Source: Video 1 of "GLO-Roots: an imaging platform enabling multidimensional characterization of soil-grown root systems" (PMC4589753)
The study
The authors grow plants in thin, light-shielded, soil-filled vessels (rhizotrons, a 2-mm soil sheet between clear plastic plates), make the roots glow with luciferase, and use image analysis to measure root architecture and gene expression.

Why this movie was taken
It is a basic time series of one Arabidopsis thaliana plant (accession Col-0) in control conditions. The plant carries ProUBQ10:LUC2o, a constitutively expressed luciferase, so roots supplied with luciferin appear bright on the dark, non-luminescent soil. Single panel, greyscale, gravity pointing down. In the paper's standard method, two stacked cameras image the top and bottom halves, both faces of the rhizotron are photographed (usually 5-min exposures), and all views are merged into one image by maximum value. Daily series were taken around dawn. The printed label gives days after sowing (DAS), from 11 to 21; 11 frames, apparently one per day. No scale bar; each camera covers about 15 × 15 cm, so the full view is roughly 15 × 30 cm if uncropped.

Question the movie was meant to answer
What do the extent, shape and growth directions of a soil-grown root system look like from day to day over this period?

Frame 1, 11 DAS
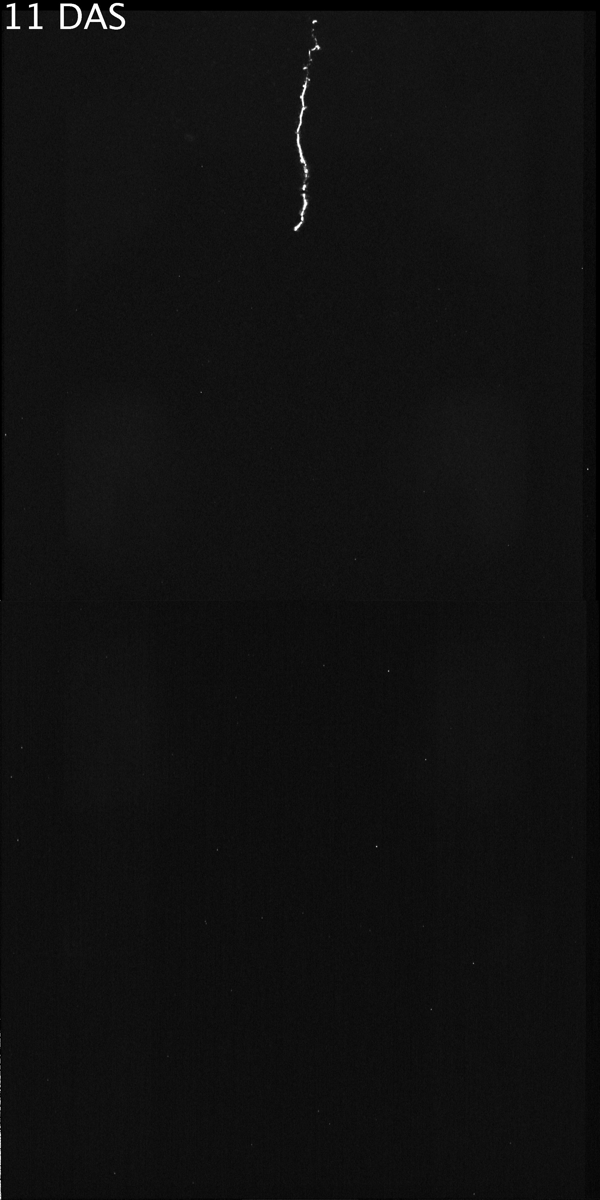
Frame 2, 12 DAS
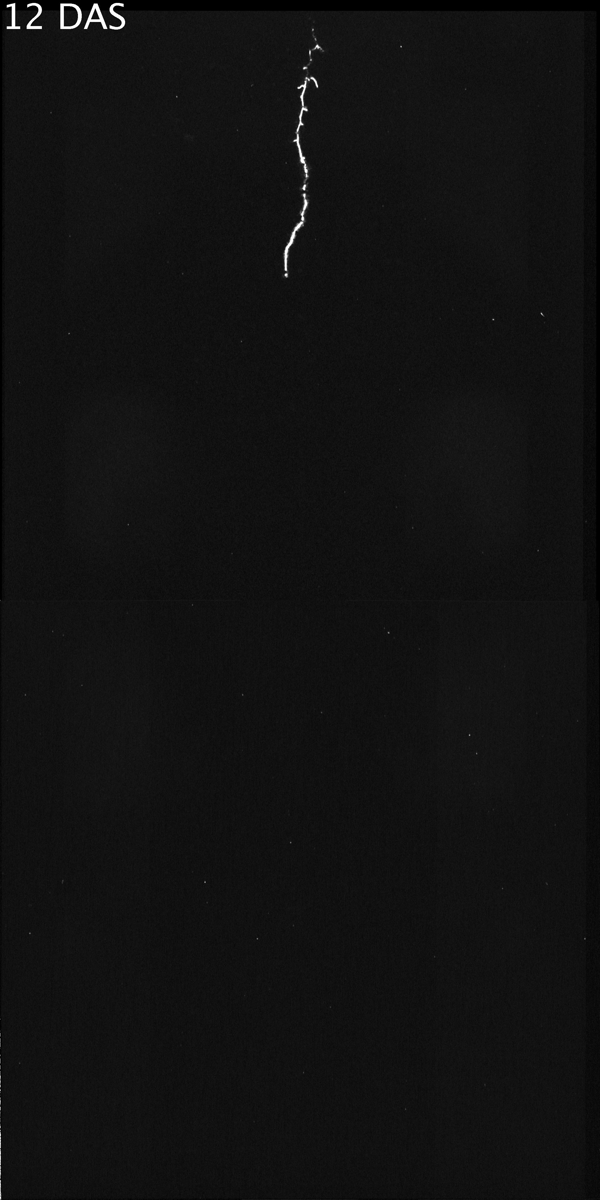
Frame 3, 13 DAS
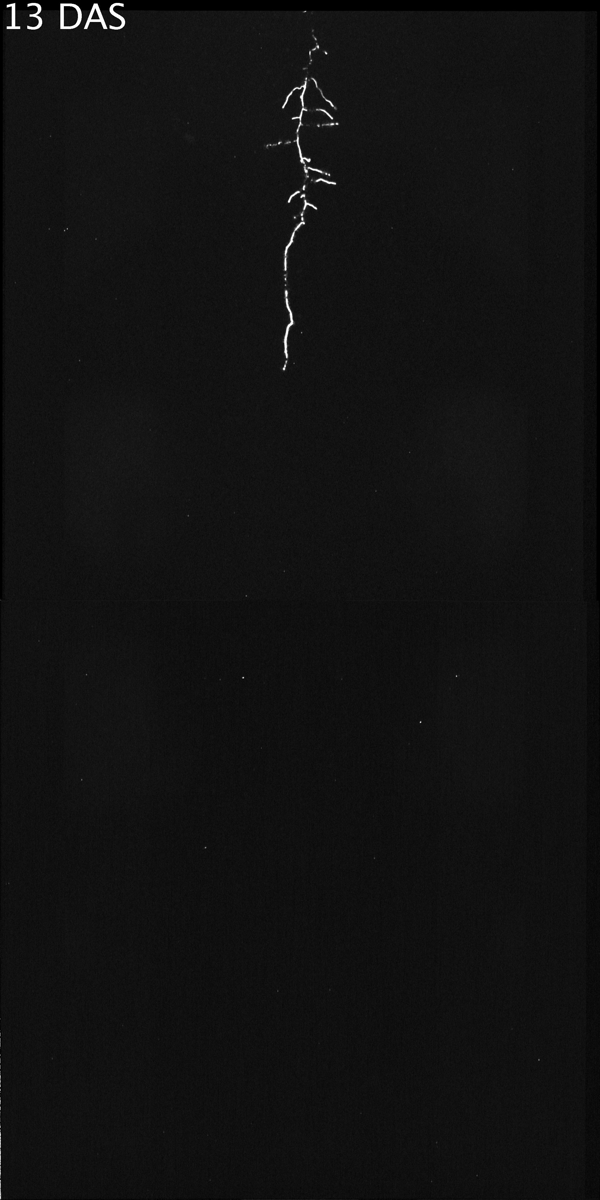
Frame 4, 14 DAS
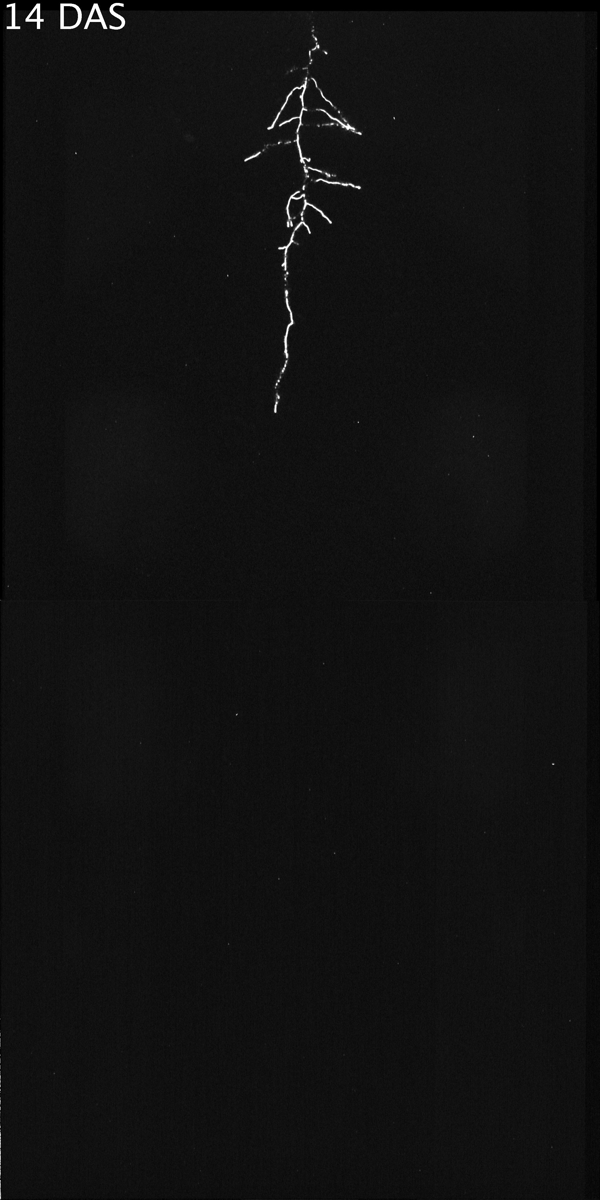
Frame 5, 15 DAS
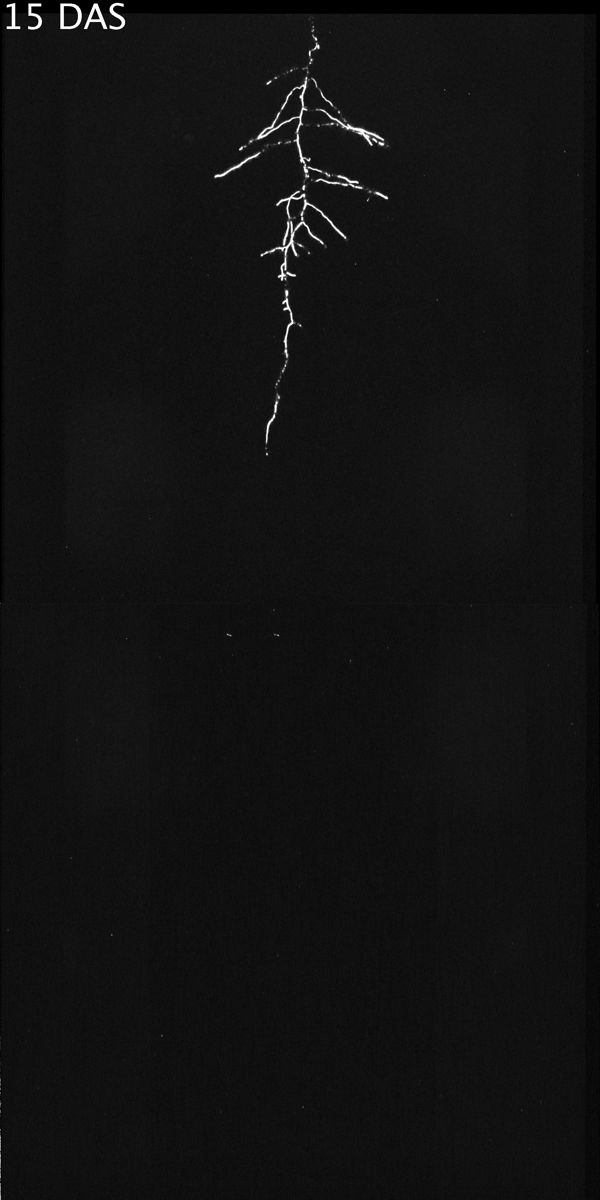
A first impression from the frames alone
The speed of the branching front echoes the primary's own speed about three days earlier. Frames, using the notes' measurements (uncropped view assumed): the unbranched zone shrank from about 4 to 2.6 cm by 16 DAS, then widened to about 5.4 cm by 21 DAS. The primary's slow spell at 14-16 DAS (about 1.1, 1.1, 0.9 cm per day) is followed by a slow front at 17-19 DAS (about 0.5-1.1 cm per day). Its faster growth from 17 DAS is followed by a front that advanced about 2 cm on 21 DAS. Established: laterals are primed near the tip and emerge after a developmental delay. Inference: emergence in soil runs on a nearly fixed tissue age of about 2.5-3 days, so the distribution of branches with depth is a delayed record of tip speed. The apparent slight lengthening of the delay, from 2.2-2.6 to 2.8-3.1 days, would be a second effect worth testing.

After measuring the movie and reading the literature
Branch-free root tip has no fixed length
In two of three soil-grown Arabidopsis plants, new side roots did not appear at a fixed distance behind the main root's tip; a delay of roughly three days after the tip passed fits much better, but so does a branching edge that simply advances at a steady pace.

A growing root leaves a stretch behind its tip with no visible side roots. The first reader proposed that the lower edge of branching replays the tip's speed three days later, because side roots emerge at a fixed tissue age.

Two parts fail. The speed echo is not demonstrated: r = 0.51, seven steps, p = 0.16, and simulated roots with a truly fixed age give -0.45 to 0.83, so the test cannot decide. The lengthening delay fades once doubtful early frames are handled.

The measurements themselves are sound. Frames are registered. Along the straightened primary the bare stretch shrank from 161 px at 13 DAS to 108 at 16, grew to 219 at 20, and was 205 at 21; the front was slow at 17-20 DAS and jumped at 21.

Scoring each lateral separately is more powerful. In Video 1, 36 laterals fit a fixed age of 2.6 d far better than a fixed distance (log-likelihood -17.6 against -34.9). In Video 2, age also wins in the control plant (13 laterals, -14.1 against -32.9), while the water-deficit plant (11 laterals) is undecided. So fixed distance is rejected in 2 of 3 plants. The control is the telling one: its tip almost stalled, yet branching advanced and the bare stretch shrank from 66 to 22 px over 19-23 DAS, returning to 31 at 24.

Whether tissue age is the cause is untested. A front advancing at its own steady pace in each plant fits as well or slightly better (AIC 94.0 against 95.8). A single delay for all three plants is rejected (p = 0.005); the means are 2.6, 3.0 and 3.3 d, and in the Video 2 plants individual mid-interval ages run from 2.0 to 4.5 d. The source paper's Figure 6 shows primordia waiting in dry soil and resuming within a day of watering, so emergence can be held back. Sampling was daily, and scoring was by eye, unblinded. No primordium marker or imposed speed change is available.

The source paper plots growth rate and laterals per length but not the front or a delay. The nearest study followed day cohorts of Arabidopsis root on agar at constant tip speed; a review already says that emergence distance depends on initiation site and primordium rate. What is left is a small soil-grown case, three plants with changing tip speed, arguing against a constant branch-free length: ordinary biology, modestly useful to root models.

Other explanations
1. Steady branching front, set by the shoot or plant and not by tip history: not excluded in any of 3 plants; AIC 94.0 against 95.8 for age with own means, and better in the Video 2 control (-9.6 against -14.1, one more parameter). Against it: it needs three speeds (51, 25, 47 px/d), the slowest where the tip slowed; forcing one shared speed raises AIC to 105.4, but forcing one shared age also raises it, to 102.4, so sharing hardly separates them. About 30%.
2. Fixed distance behind the tip: rejected in 2 of 3 plants, undecided in the water-deficit plant. About 3%.
3. Visibility: soil masking, faint stubs and fading luciferin can shift a first sighting by a day or more. Correcting a possibly hidden 12-DAS tip leaves age ahead of distance (-15.1 against -34.9). A source of noise; about 5% as the main cause.
4. Unequal intervals: the paper says daily series were imaged at dawn +/-1 h. The 96-px step at 13 DAS (about 2.4 cm) exceeds every 13-DAS point in Figure 2D (below about 1.6 cm/d), so that step is suspect; using only the 23 laterals formed after it keeps age ahead of distance (-9.9 against -21.3).
5. Camera seam in the Video 2 control: the tip slows near the seam but had already dropped to about 16 px/d above it and later crosses it, so it is not simply clipped. Why it slowed is unknown.

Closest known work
Nearest: PMC4762386 (opened): Arabidopsis on agar, root segments laid down in one-day cohorts followed until laterals emerge (98% of primordia emerge). Same cohort-by-age approach; there the tip ran at a constant 10.8 mm/d, where age and distance cannot be separated.
PMC6433717 (opened): review; initiation to emergence 1.6-2.2 d in Arabidopsis; emergence distance depends on initiation site and rate of primordium formation; it also says primordium rates vary and emergence is asynchronous. The principle is stated there.
PMC2577305 (opened): Arabidopsis model coupling initiation and emergence; no front delay against tip speed in the passages read.
PMC5441853 (opened): RootBox pea model with a constant apical zone (2.5 cm, set so for lack of data): the fixed-distance assumption, in another species.
PMC6694179, PMC4585423, PMC8136655, PMC7475264 (opened): nothing on this relation in the passages read.
Memory lead only, not checked: older maize work relating apical unbranched length to elongation rate.
Left as new: a comparison of age with distance in 3 soil-grown plants whose tip speed changes, decisive against distance in 2.

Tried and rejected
Lag correlation of speeds: p = 0.16, and no power by simulation. Automatic side-band front: irregular because of bends and neighbouring roots. Lengthening delay: shrinks when the 12-DAS tip is corrected or early tissue dropped. One common delay for three plants, claimed in my first draft: rejected, p = 0.005, AIC 102.4 against 95.8 with own means. Age over a steady front: not supported (AIC 95.8 against 94.0). Branch density following tip speed: 7-10 laterals per 100 px on each day from 11 to 18 DAS, no clear dependence.

